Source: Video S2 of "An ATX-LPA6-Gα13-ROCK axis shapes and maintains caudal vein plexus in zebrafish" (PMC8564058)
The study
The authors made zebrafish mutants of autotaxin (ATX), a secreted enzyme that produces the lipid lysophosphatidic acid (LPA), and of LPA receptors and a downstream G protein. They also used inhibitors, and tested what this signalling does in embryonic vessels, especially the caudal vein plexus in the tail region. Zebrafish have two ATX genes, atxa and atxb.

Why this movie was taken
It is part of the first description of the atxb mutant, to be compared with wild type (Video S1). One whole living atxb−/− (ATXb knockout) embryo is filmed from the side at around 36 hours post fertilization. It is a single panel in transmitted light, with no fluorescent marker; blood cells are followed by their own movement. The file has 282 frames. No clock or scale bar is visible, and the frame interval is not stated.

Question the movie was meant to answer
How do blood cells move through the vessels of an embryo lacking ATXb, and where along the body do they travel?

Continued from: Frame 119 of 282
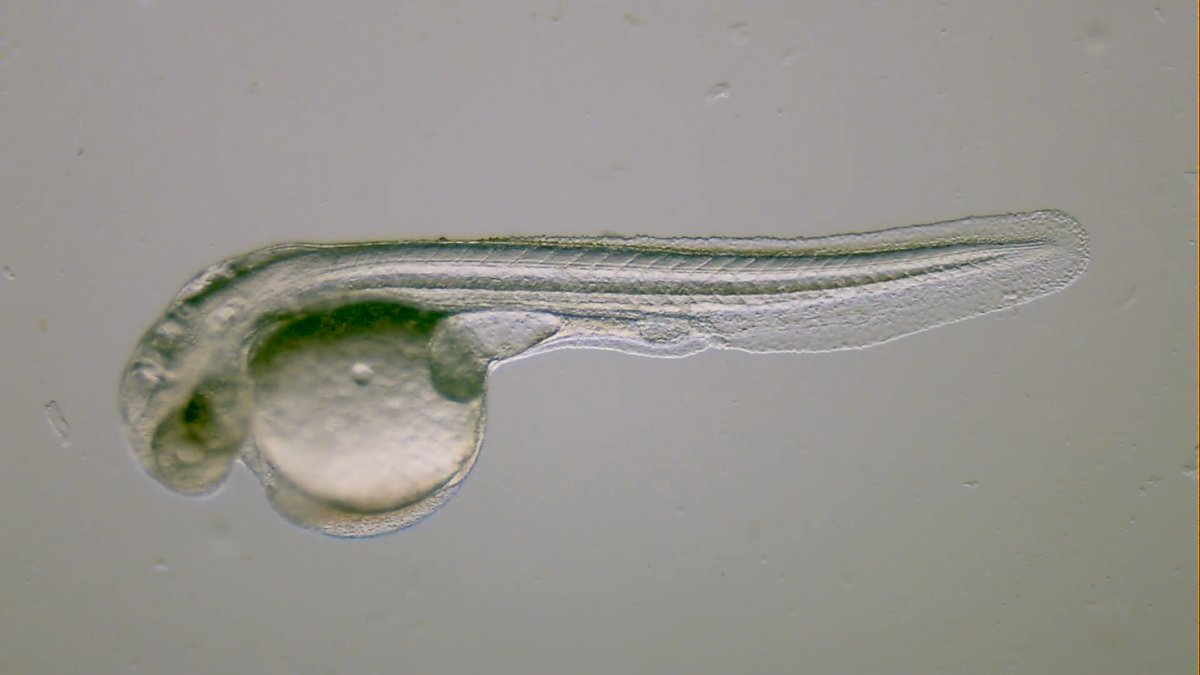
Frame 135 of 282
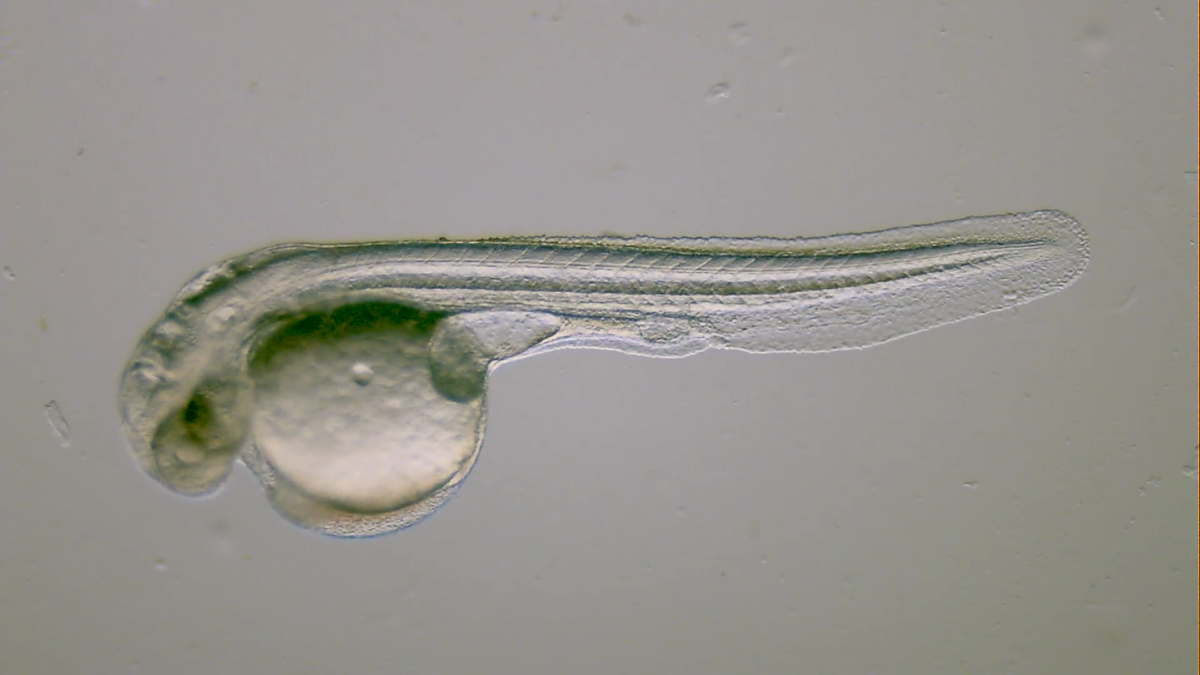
Red cells are unevenly shared between the moving and resting parts of the circulation. The packed cells under the yolk carry an obvious haemoglobin tint and stay put. The tail channel is as pale as the fin fold although cells are seen streaming headward through it. Moving blood in a shallow vessel holds too few cells in depth to tint the tissue, so its paleness means thin, steady traffic, not absence of blood and not gross pooling there.

The store of cells near the heart's inflow probably costs the circulation: cells parked there are missing from the trunk, and the aorta indeed shows separate cells or small groups instead of a dense column. In the presumed wild-type companion the layer under the yolk is only a thin line without comparable tint, and aortic traffic is denser. Pooling before the heart could reflect weak pumping, a misshapen venous inflow, or both.

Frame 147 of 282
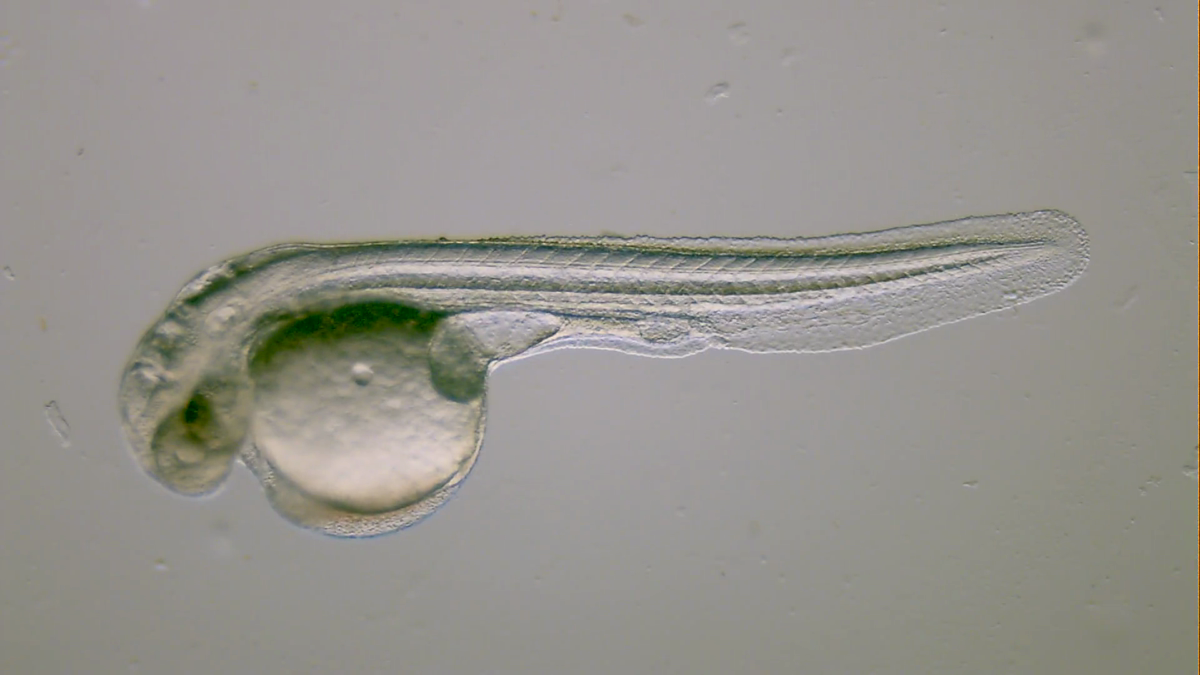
Blood completes its tail circuit again during a contraction near frame 137. Aortic cells pass tailward behind the yolk extension, and a dark venous cell above the extension comes headward toward the rear of the yolk. Seen together with the slow headward drift in the tail channel, this places cells on every trunk and tail segment of the loop in one heartbeat or so. An early shortcut in the front trunk cannot carry all the blood.

Primitive red cells arise mostly in the intermediate cell mass of the trunk and usually enter circulation at about 24–26 hpf. Their arrival under the yolk shows that the venous route to the heart opened earlier. Their present stillness there means that opening the route did not guarantee brisk flow. The packed layer again rocks with the beat but keeps its outline.

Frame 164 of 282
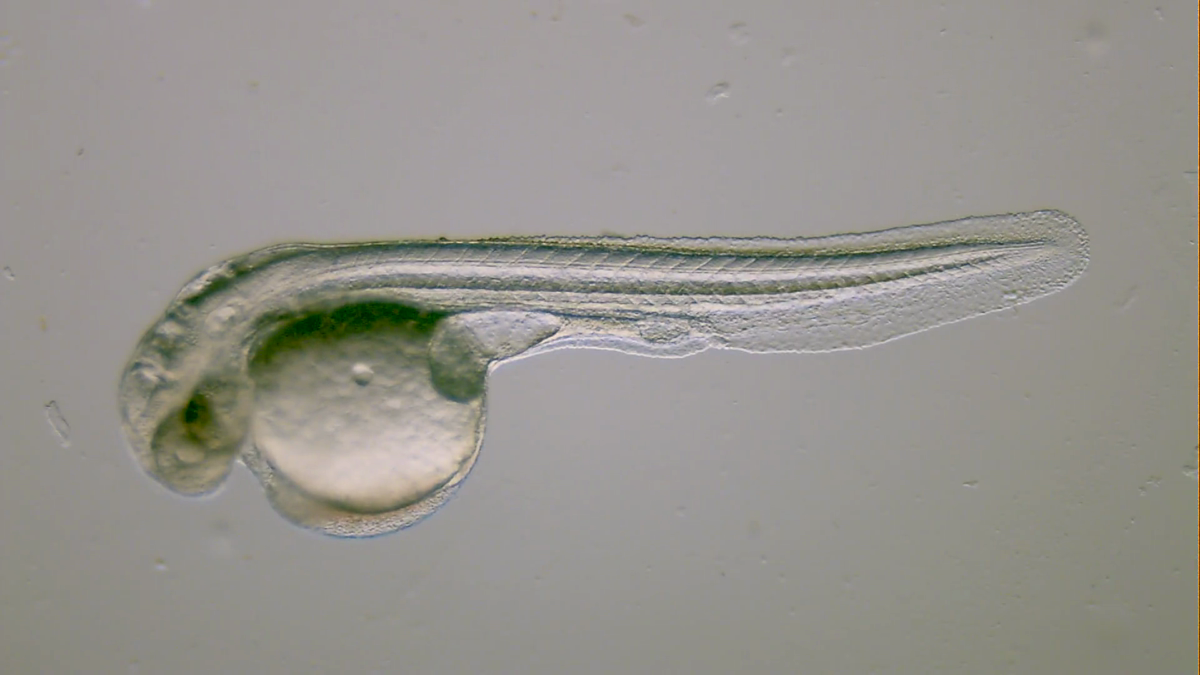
Red cells pass in both directions beneath the notochord around the vent. In the upper stream, the dorsal aorta, they move tailward. In the lower stream, the posterior cardinal vein, they move headward at similar speed. The gut and pronephric ducts also run through this strip and account for streaks that stay fixed, but the moving cells mark the two blood vessels.

Behind the vent the streams separate, with pale unmoving tissue between them, then meet at the caudal turn. Aorta and vein are therefore distinct along the trunk, and the headward stream can be followed from tail to vent. Cells in the wide tail channel move together at about a quarter of the aortic speed. Their cohort stays recognisable across the whole interval, as expected where flow is smooth and slow. Under the yolk the tint rises and falls with small to-and-fro movements of the packed cells.

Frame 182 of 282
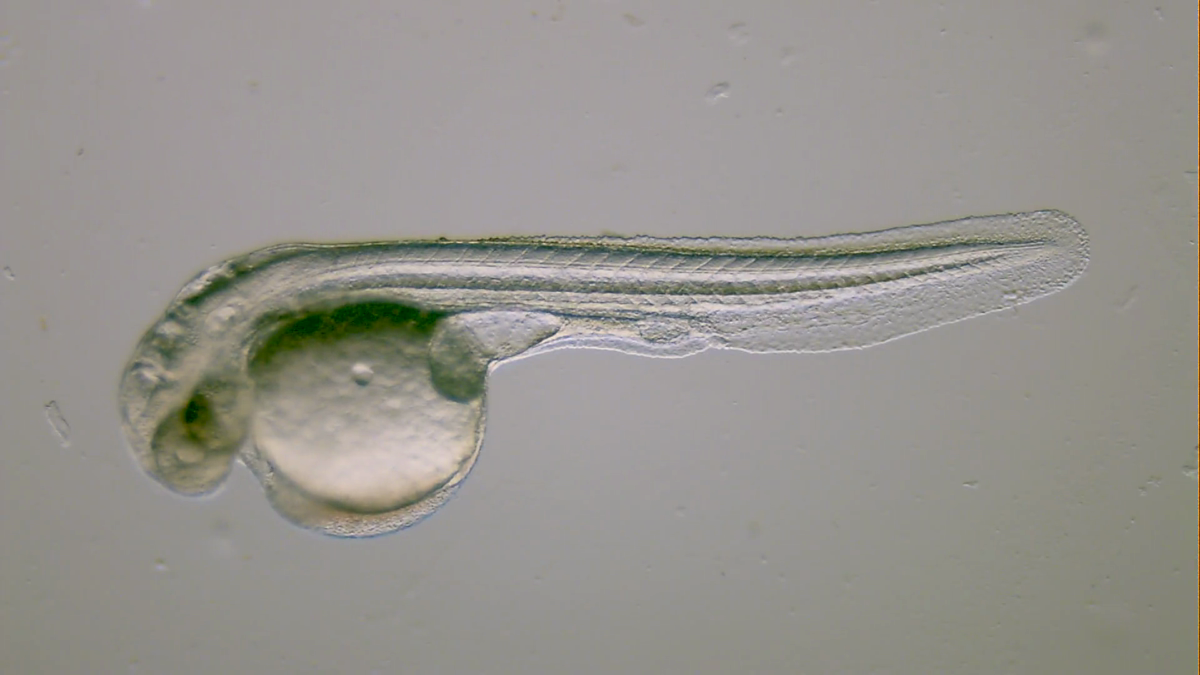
The heart contracts twice and the loop keeps running. Aortic cells enter the view slowly above the yolk and move faster farther tailward, which probably reflects a narrowing aorta. Dark cells in the tail channel drift headward as a group and slow further near the vent. The same low-resistance loop therefore stays open from beat to beat.

The trunk and tail are clear, without the opaque patches that dying tissue usually shows, but health is no measure of this circulation. Zebrafish embryos get enough oxygen through the skin to live for days without a working circulation (PMC7518251), whereas mouse embryos lacking autotaxin die at about E9.5 with yolk-sac vessel defects (PMC10629499). The rear tail, beyond the point where cells turn back, looks just as sound as the perfused part, so it tolerates the lack of visible red cells.

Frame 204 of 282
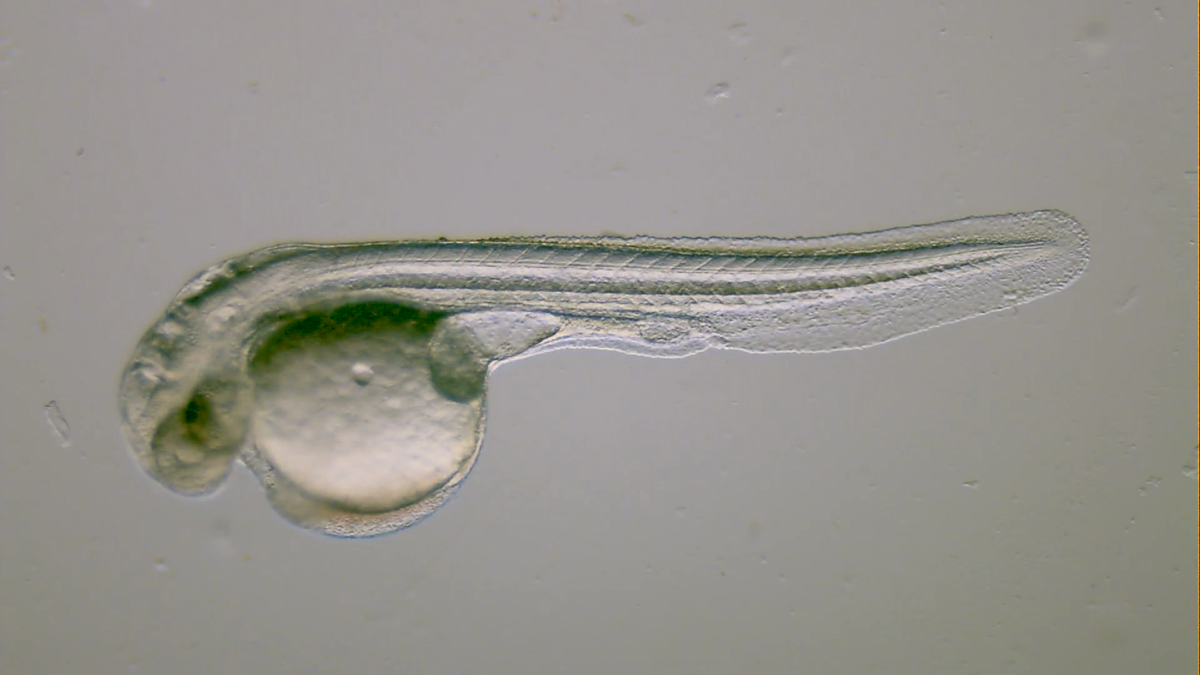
Blood moves briskly in the trunk during these 22 frames. An aortic cell crosses from above the rear yolk to above the yolk extension, about 7% of the embryo's length, while a venous cell behind the extension comes back by about 8%. In the tail channel, a dark cluster covers only about 1.4% in the same one and a half beats.

Pigment offers a check on age. By 36 hpf an untreated zebrafish normally has a dark retina and melanophores, but here the eye is mostly pale and the trunk unpigmented. The presumed wild-type companion also lacks trunk melanophores and has an eye of similar overall darkness. A shared cause, such as a melanin inhibitor like PTU or the fish line used, is therefore likelier than delayed development in this embryo alone. Stage still matters, because the plexus is remodelling at this time, but pallor is no evidence that this embryo lags.

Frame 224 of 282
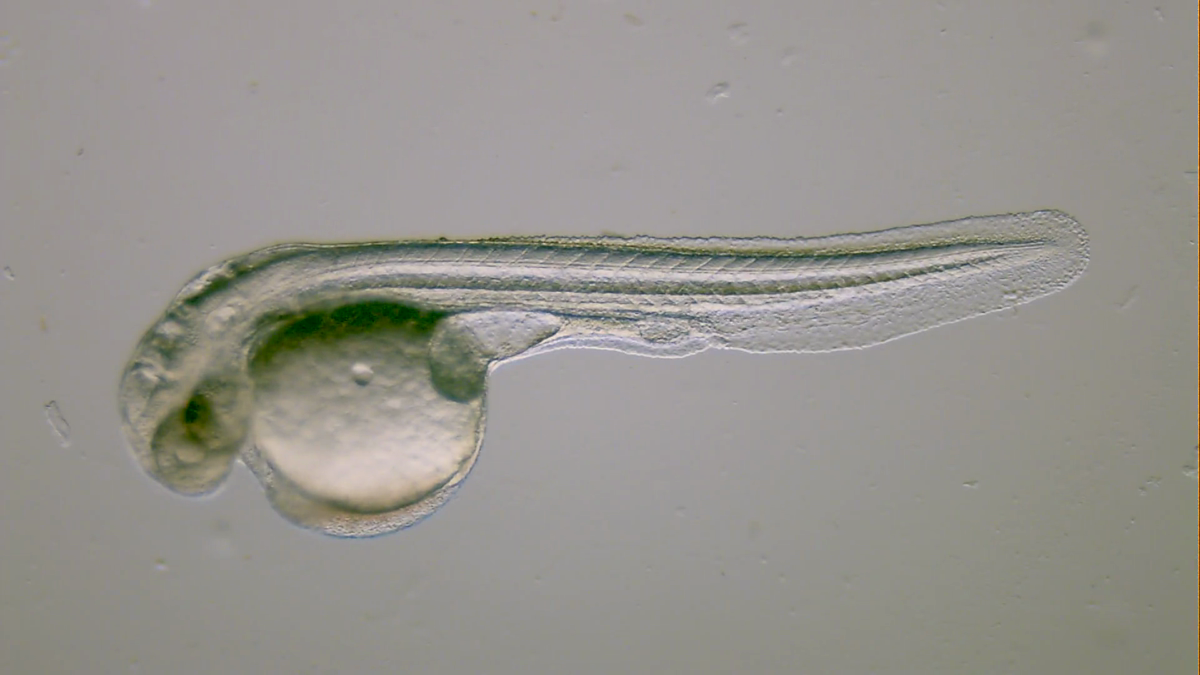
The loop continues through two contractions. One aortic cell travels tailward above the hindgut by about 7% of the embryo's length, and a venous cell above the yolk extension moves headward by about 6%. A dark cluster in the tail channel trails at little more than 1%. Both limbs of the circuit carry traffic, so this embryo does not need ATXb to open an aorta, a trunk vein and a connection between them, if it is the knockout.

Autotaxin is secreted, so ATXa could supply LPA to vessel-lining cells that lack ATXb. In other zebrafish mutants, decay of faulty messenger RNA can also raise expression of related genes. Either could preserve this basic loop while leaving finer patterning, such as division of the plexus, more sensitive. Testing that would need loss of both ATX genes or of the LPA receptors, with labelled endothelium.

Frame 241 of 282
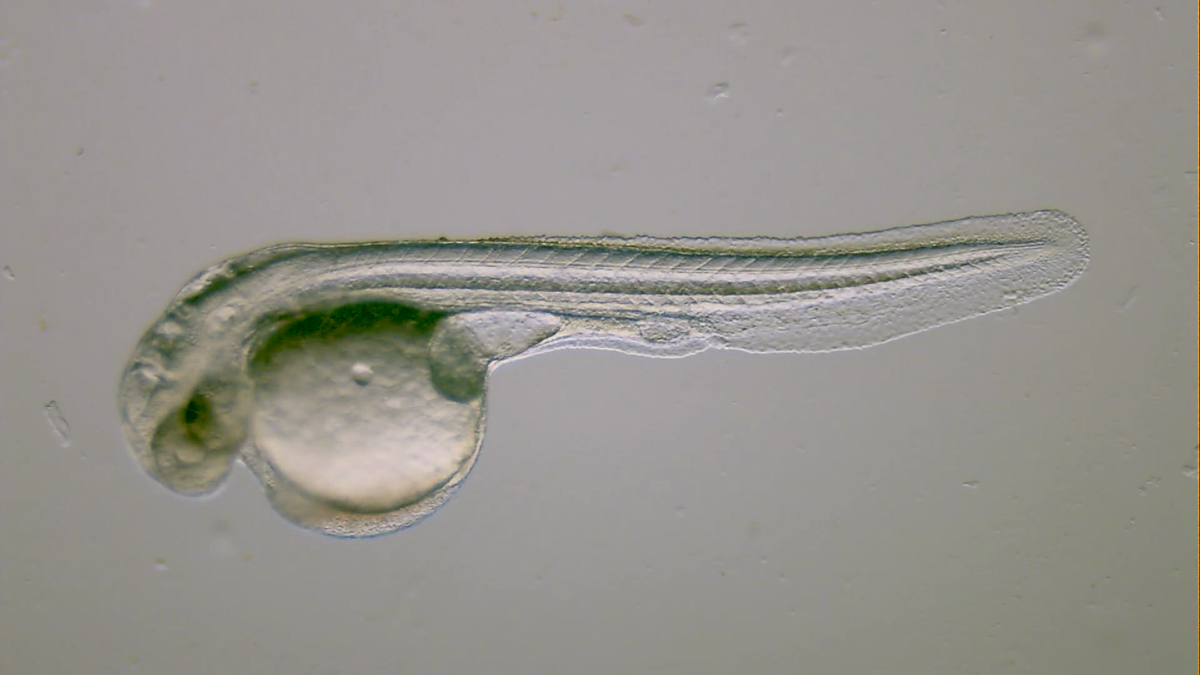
Cells fill the wide tail channel and move headward as a sheet, without visibly parting around fixed islands. A plexus normally begins as venous sprouts guided by BMP signals (PMC7518251); the sprouts join, and pillars later divide perfused spaces into separate vessels (PMC6026200). An undivided stream could mean that sprouts made too few meshes, that pillars did not form, or that branches fused. Blood movement alone cannot choose among these.

Aortic and trunk-vein cells keep feeding and draining this channel at two to four times its speed per beat, so the loop works despite the simple shape. If LPA supports division of the plexus, its loss would change how the bed is arranged before it stopped the return of blood. The packed cells under the yolk remain in place through a contraction near frame 239.

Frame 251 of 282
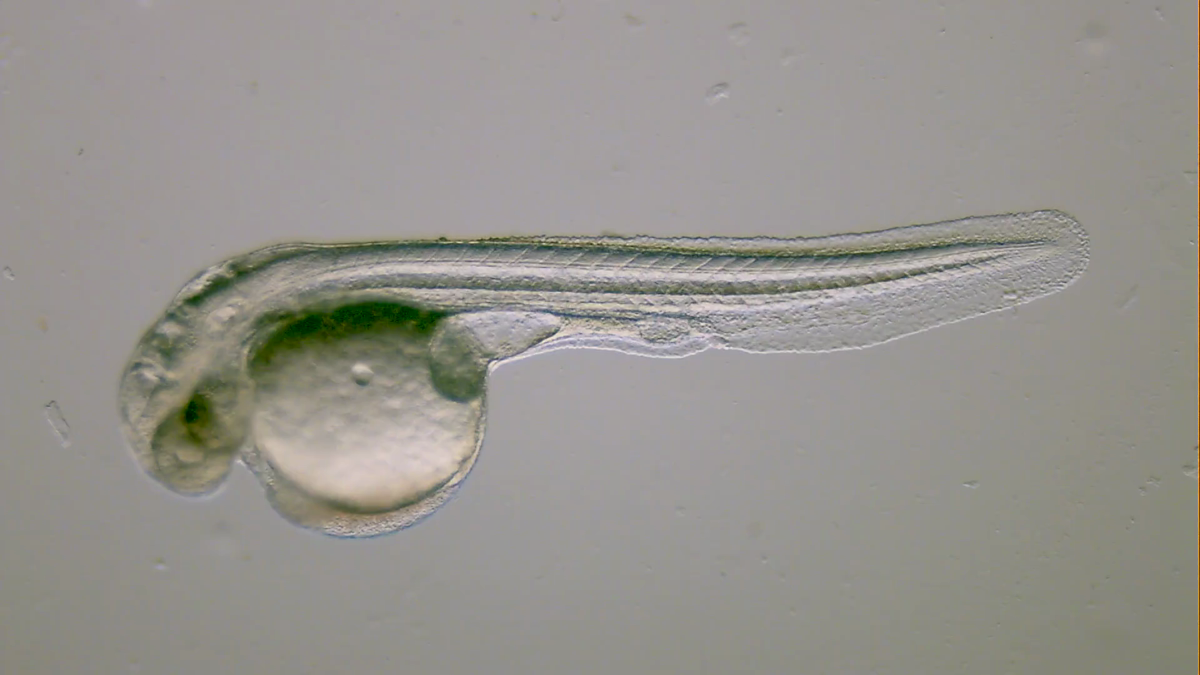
The heart drives the loop at a regular rhythm of about one contraction per fifteen frames, and its movement can be followed between head and yolk. During these ten frames cells continue tailward in the aorta and headward in the trunk vein and tail channel. The side view still does not resolve the chambers well enough to judge output or looping.

That matters because autotaxin may act on more than vessels: in zebrafish, knockdown of autotaxin or the receptor Lpar3 disturbs Kupffer's vesicle and left–right asymmetry (PMC5121889), which normally guides heart looping. The packed red cells before the heart could result from weak filling or pumping, with low tail flow as a consequence. They could equally sit in a misshapen yolk vein while the heart itself is sound. Regular beating rules out cardiac arrest but does not separate these possibilities.

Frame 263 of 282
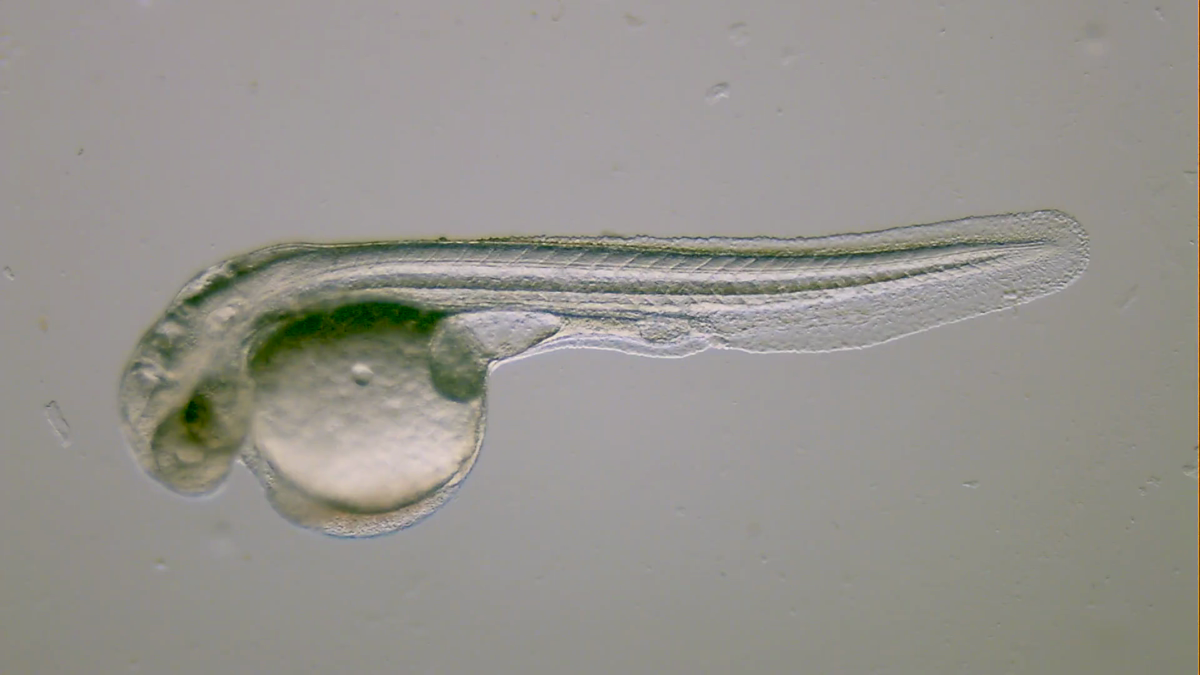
Red cells reach the tail above the wide channel: a dark aortic group moves tailward there by about 4% of the embryo's length, toward the turn. Cells below it creep headward, slowest beside the vent. Fewer cells stand out in the trunk vein at this moment, although the channel feeding it keeps moving. The pool under the yolk stays in place.

The haemoglobin tint gives a coarse check on vessel integrity. LPA is known from other work to affect endothelial junctions, so its loss could in principle make vessels leak. No tinted patch stands out in the brain, trunk or fin fold, which argues against a large haemorrhage, although a small bleed would not show. Plasma also limits what cells can report. Vessels too narrow for red cells may carry plasma beyond the turn, so the rear tail is free of visible cells but not proved unperfused.

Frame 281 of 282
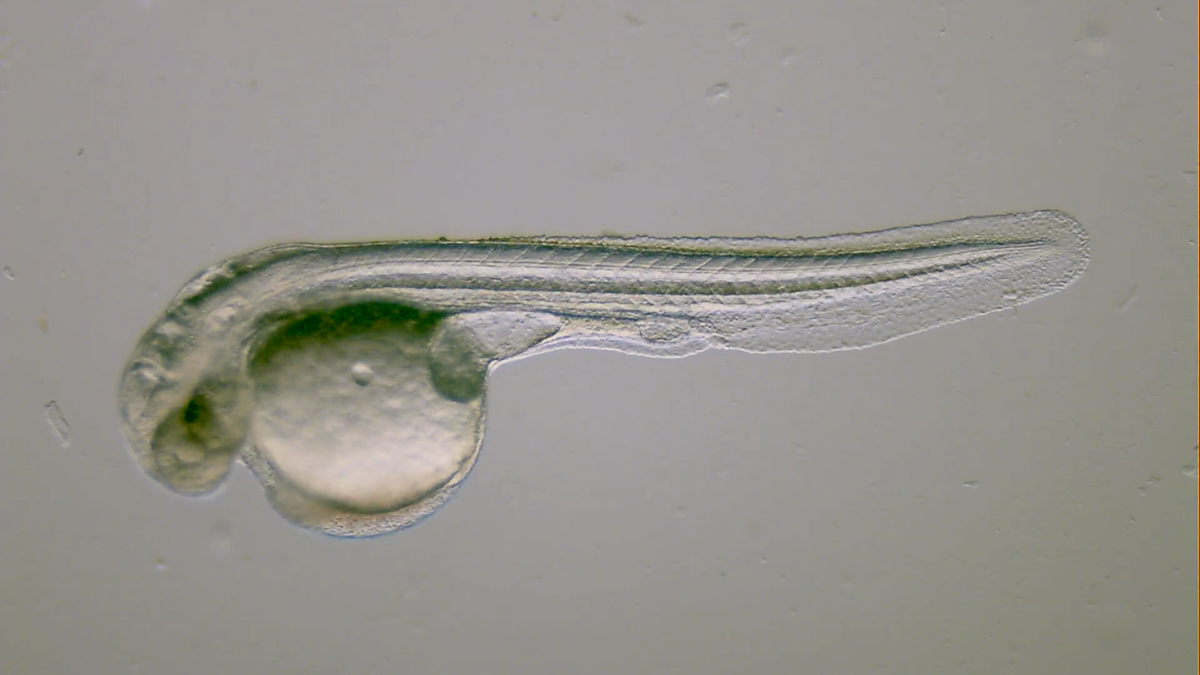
The circulation ends the film still running. The heart contracts near frame 270, aortic cells move tailward above the yolk extension, and cells return headward through the tail channel and trunk vein. Blood therefore completes an arterial-to-venous loop down the trunk and back, and it turns roughly a third of the way along the tail.

Under the yolk, the visible packed cells have crept toward the heart by less than one grain's width since the start, apart from beat-locked rocking and some shuffling near the inflow. Cells in the tail channel move more than fifty times faster. Returning blood must reach the heart past or through this pool, by a route not resolved here. Because the tail does not fill up and the pool does not grow visibly, inflow and outflow probably balance. The pattern suggests a working but inefficient circuit with many cells parked before the heart. Genotype still rests mainly on file order, and one embryo cannot assign a cause.

